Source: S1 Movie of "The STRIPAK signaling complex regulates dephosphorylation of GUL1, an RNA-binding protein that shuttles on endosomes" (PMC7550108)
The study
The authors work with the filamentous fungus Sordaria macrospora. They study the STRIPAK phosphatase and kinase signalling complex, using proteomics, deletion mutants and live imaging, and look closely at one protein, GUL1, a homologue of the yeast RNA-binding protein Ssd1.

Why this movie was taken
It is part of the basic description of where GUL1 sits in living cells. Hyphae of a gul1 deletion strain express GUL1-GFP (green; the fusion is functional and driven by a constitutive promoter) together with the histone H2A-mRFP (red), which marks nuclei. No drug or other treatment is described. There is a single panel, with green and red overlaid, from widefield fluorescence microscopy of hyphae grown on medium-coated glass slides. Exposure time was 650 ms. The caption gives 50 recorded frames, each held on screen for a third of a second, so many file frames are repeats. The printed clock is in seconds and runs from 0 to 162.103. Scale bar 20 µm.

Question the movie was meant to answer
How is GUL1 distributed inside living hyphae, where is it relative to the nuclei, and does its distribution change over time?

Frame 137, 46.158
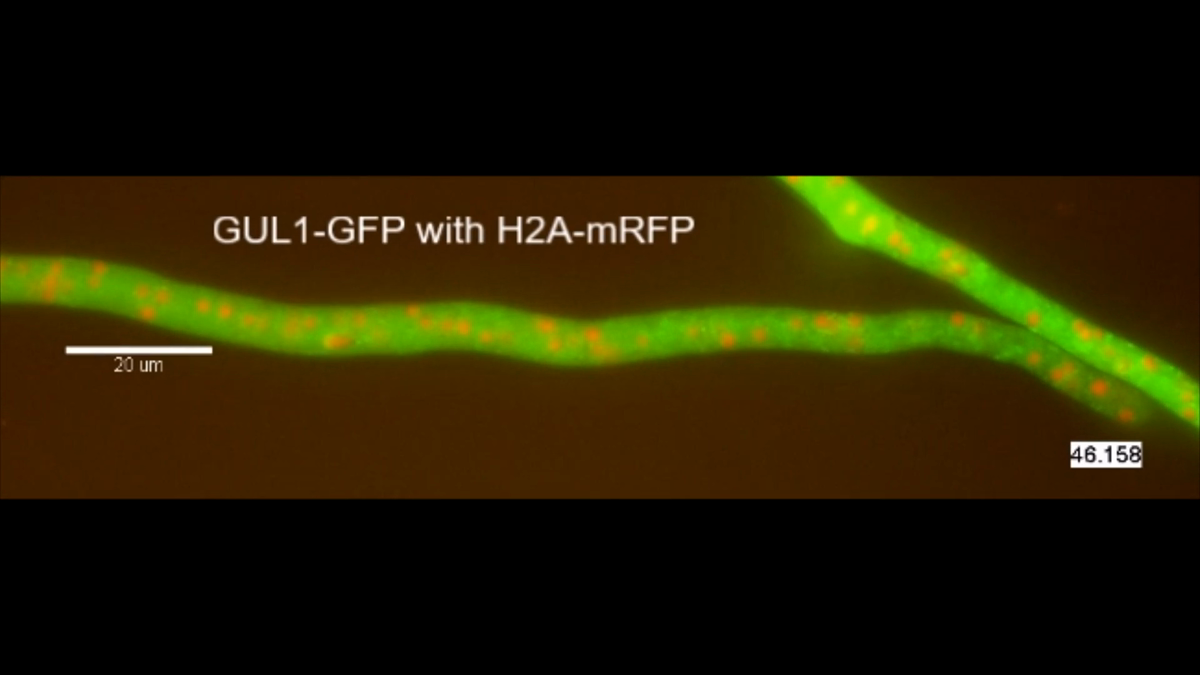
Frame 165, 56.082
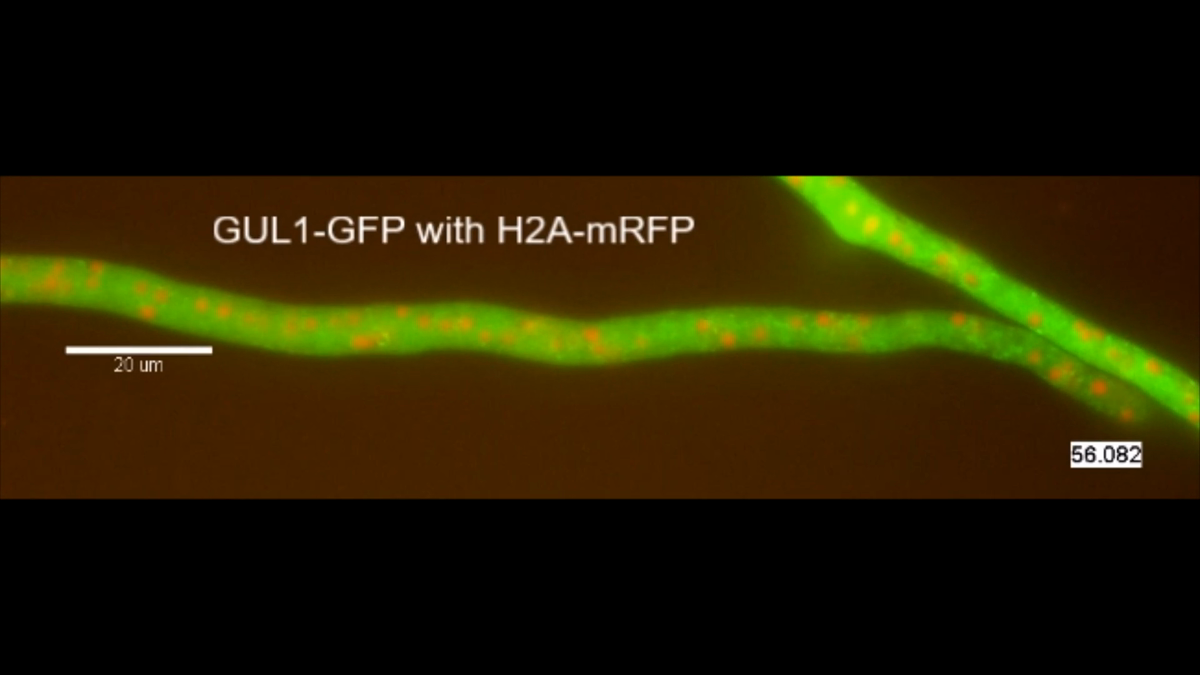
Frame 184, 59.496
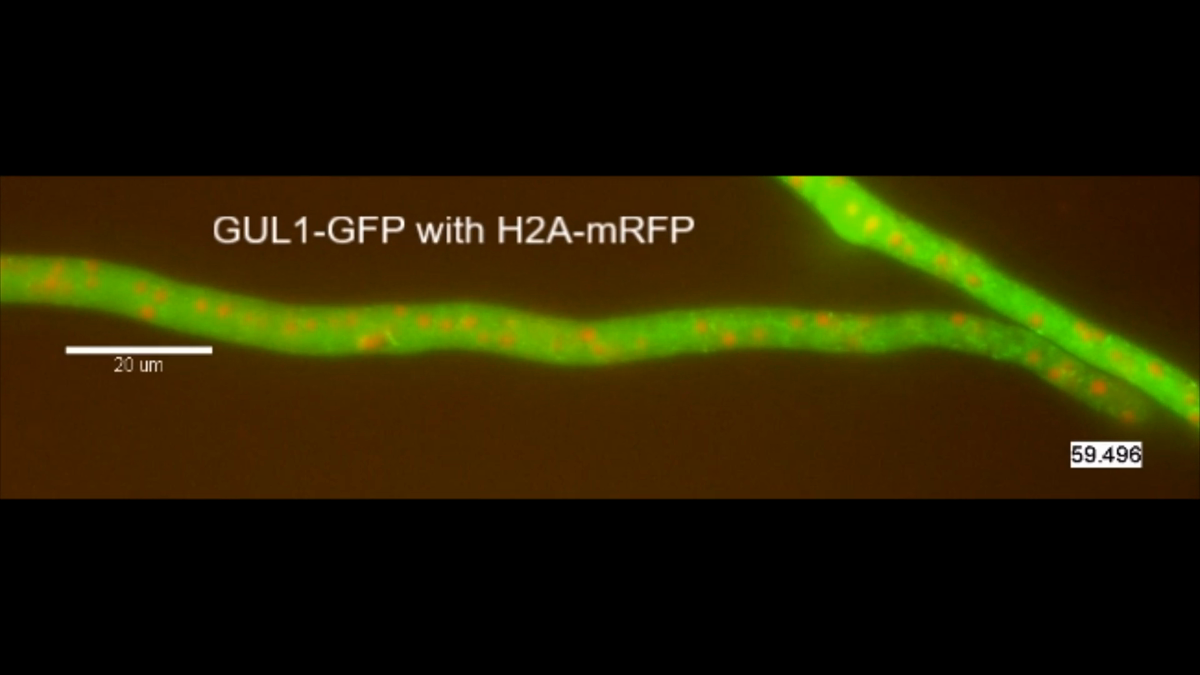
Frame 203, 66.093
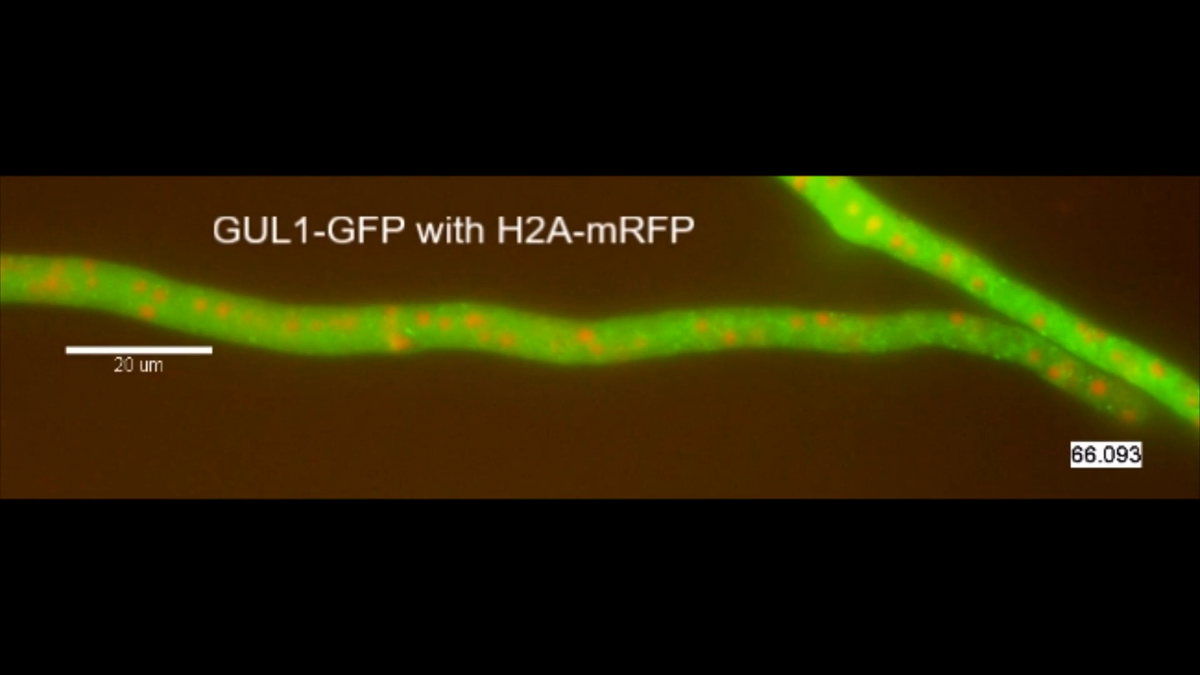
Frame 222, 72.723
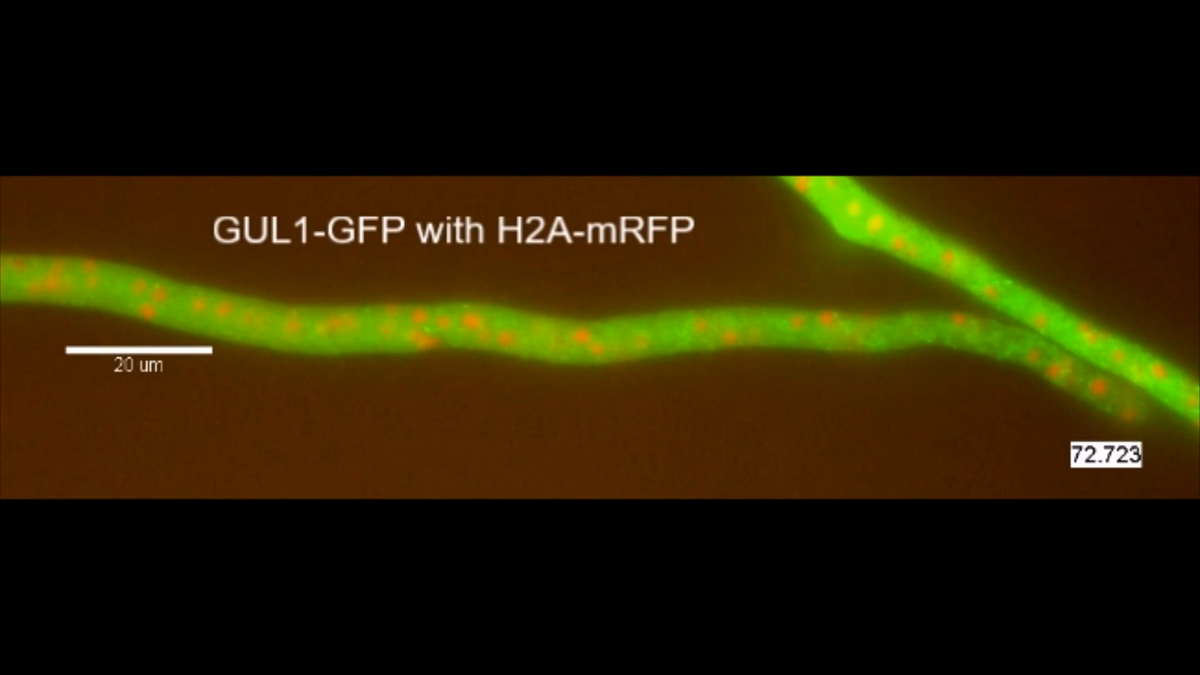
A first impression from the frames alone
Bright GUL1 particles stay at the front of a migrating nucleus, briefly forming a streak. Seen: GUL1 spots lie ahead of the H2A-mRFP signal from about 40 s, curve round its front, form a streak about 2 µm long at 59.5 s, and a punctum then moves on with the nucleus to about 73 s. A far-end nucleus also has a spot ahead of it at about 46 s. Most fine puncta show no such link. Inference: the particles may sit at a leading microtubule-organising site, ride the same track, or be pushed. If the two channels were taken one after the other, a lag of about a second at 0.5 µm/s would give an offset well under 1 µm, and the nucleus's own gap in GUL1 lies behind the spots, so lag alone is a poor explanation. A GUL1 pool travelling with nuclei could place mRNAs near particular nuclei in a shared cytoplasm.

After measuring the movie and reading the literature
GUL1 dots travel beside a few moving nuclei
In one fungal movie one measured nucleus, and a second judged by eye, out of 32 scored moving nuclei had bright dots of the RNA-binding protein GUL1 travelling ahead of them for about 10 to 20 seconds, but moving nuclei as a group showed no clear front preference.

The counts go against a general rule. Among moving nuclei in S1, other than the one reported, bright GUL1 puncta are in front in 9% of samples, behind in 6% and beside in 14% (87 samples, 31 tracks). Co-moving spots split 16 front, 14 back, 13 side. Even for the reported nucleus only 2 of 23 samples score a strong front spot, within the 0-9% given by time-shifted puncta. By the first reader's own refutation test, a front preference of GUL1 on moving nuclei is not supported.

The single event is nevertheless real as seen. One nucleus travels about 32 µm while its neighbours hardly move. In five consecutive records, 43-56 s, particles sit 2.1-2.9 µm ahead of the centre of the dark gap the nucleus leaves in the green channel, and at 59.5 s they form a short streak. The two colours were taken one after the other, with the gap about 0.7 µm ahead of the red nucleus, but the particles lie beyond the gap, so lag does not explain them. They do not stay in front: the nucleus draws level by 66-69 s and is past them by 73 s. A second, left-moving nucleus has a leading spot for about three records, by eye.

S10 (GUL1-GFP in Δpro45, one channel, 0.7 s steps) gives two more by-eye cases in one hypha of about 15 visible nuclei. A dot abuts the leading side of a nucleus that drifts about 3 µm in about 80 s, and another precedes a left-moving nucleus. Against this, a nearly stationary nucleus there also has a one-sided dot, the left-mover later has a trailing dot, and automatic scoring was unreliable and not above time shifts.

Two explanations are about equal. Some nuclei may carry GUL1 at one side, perhaps at the spindle pole; or particles may share the nucleus's track or be pushed, which fits the S1 offset and overtaking better. Attachment, spindle-pole identity, microtubule dependence and mRNA delivery are all untested: no marker is present, and the benomyl movie shows no marked nuclei.

The paper already reports GUL1 close to nuclei, 'suggesting a localization to spindle pole bodies', from this movie and Fig 6. What remains is the time course of a few dots travelling with nuclei, and nucleus-abutting dots in Δpro45, which the passages read and S6 Fig do not mention. Perinuclear GUL-1 is known in Neurospora, and a leading centrosome protein in Phytophthora. The next test is GUL1-GFP with a spindle-pole marker, imaged simultaneously, with and without PRO45.

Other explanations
1. Same track or passive pushing: endosomes or mRNPs on the same microtubules, or displaced ahead of the nucleus. FOR: 2-3 µm offset, streak, overtaking. AGAINST: close abutment for about 80 s in S10. About 40%; the better reading of the S1 event taken alone.
2. Chance encounters among about 50 puncta per record. FOR: no front bias; the main nucleus's front rate (9%) lies within the time-shifted range 0-9%. AGAINST: five consecutive records with a similar offset, a continuous kymograph line, more co-moving spots than shuffled (43 against mean 11, a check, inflated as noted). About 16%.
3. Optical or merge artefact. Lag is real but cannot place spots beyond the gap in the same channel; front spots in records 13, 14 and 16 have RGB proportions like ordinary puncta (about 5/14/4 against 7/22/6); S10 needs one channel. About 4%.

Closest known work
Nearest: the source, PMC7550108 (passages read): same protein and movie, near-nuclear GUL1 and a spindle-pole suggestion. Left as new: time course of dots travelling with a few nuclei, and nucleus-abutting dots in Δpro45.
PMC10512220 (Neurospora GUL-1, passages read): perinuclear aggregates under stress (citing Herold 2019, not found in the searches, not read) and ER association; no moving nuclei or leading side in the passages read.
PMC6775453 (Phytophthora, passages read): a centrosome protein leads stretched, moving nuclei and benomyl reduces active movement; different organism, not an RNA-binding protein.
PMC8509652 and PMC4540427: search results only, not opened; nuclear migration.

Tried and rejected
Red-centred averages: spoiled by overlay text in the mask. First gap-finder: drifted into the dark wall; it gave front 4.0%, back 3.2%, rest about 3.8% at threshold 20, again no front bias. S10 script failed. S10 counts over-detected dark texture (86 and 71 'nuclei' per frame, about 15 visible): front/back 85/56 and 55/21, with time-shifted front counts of 25-105 and 9-51, so not above chance; not used for the claim. In a check the right-mover table mostly followed dark patches off the nucleus and never scored a leading dot except once (83.1 s); the left-mover table scored no dot at 57-69 s. The paper's passages on nuclei were read before the other movies were opened.

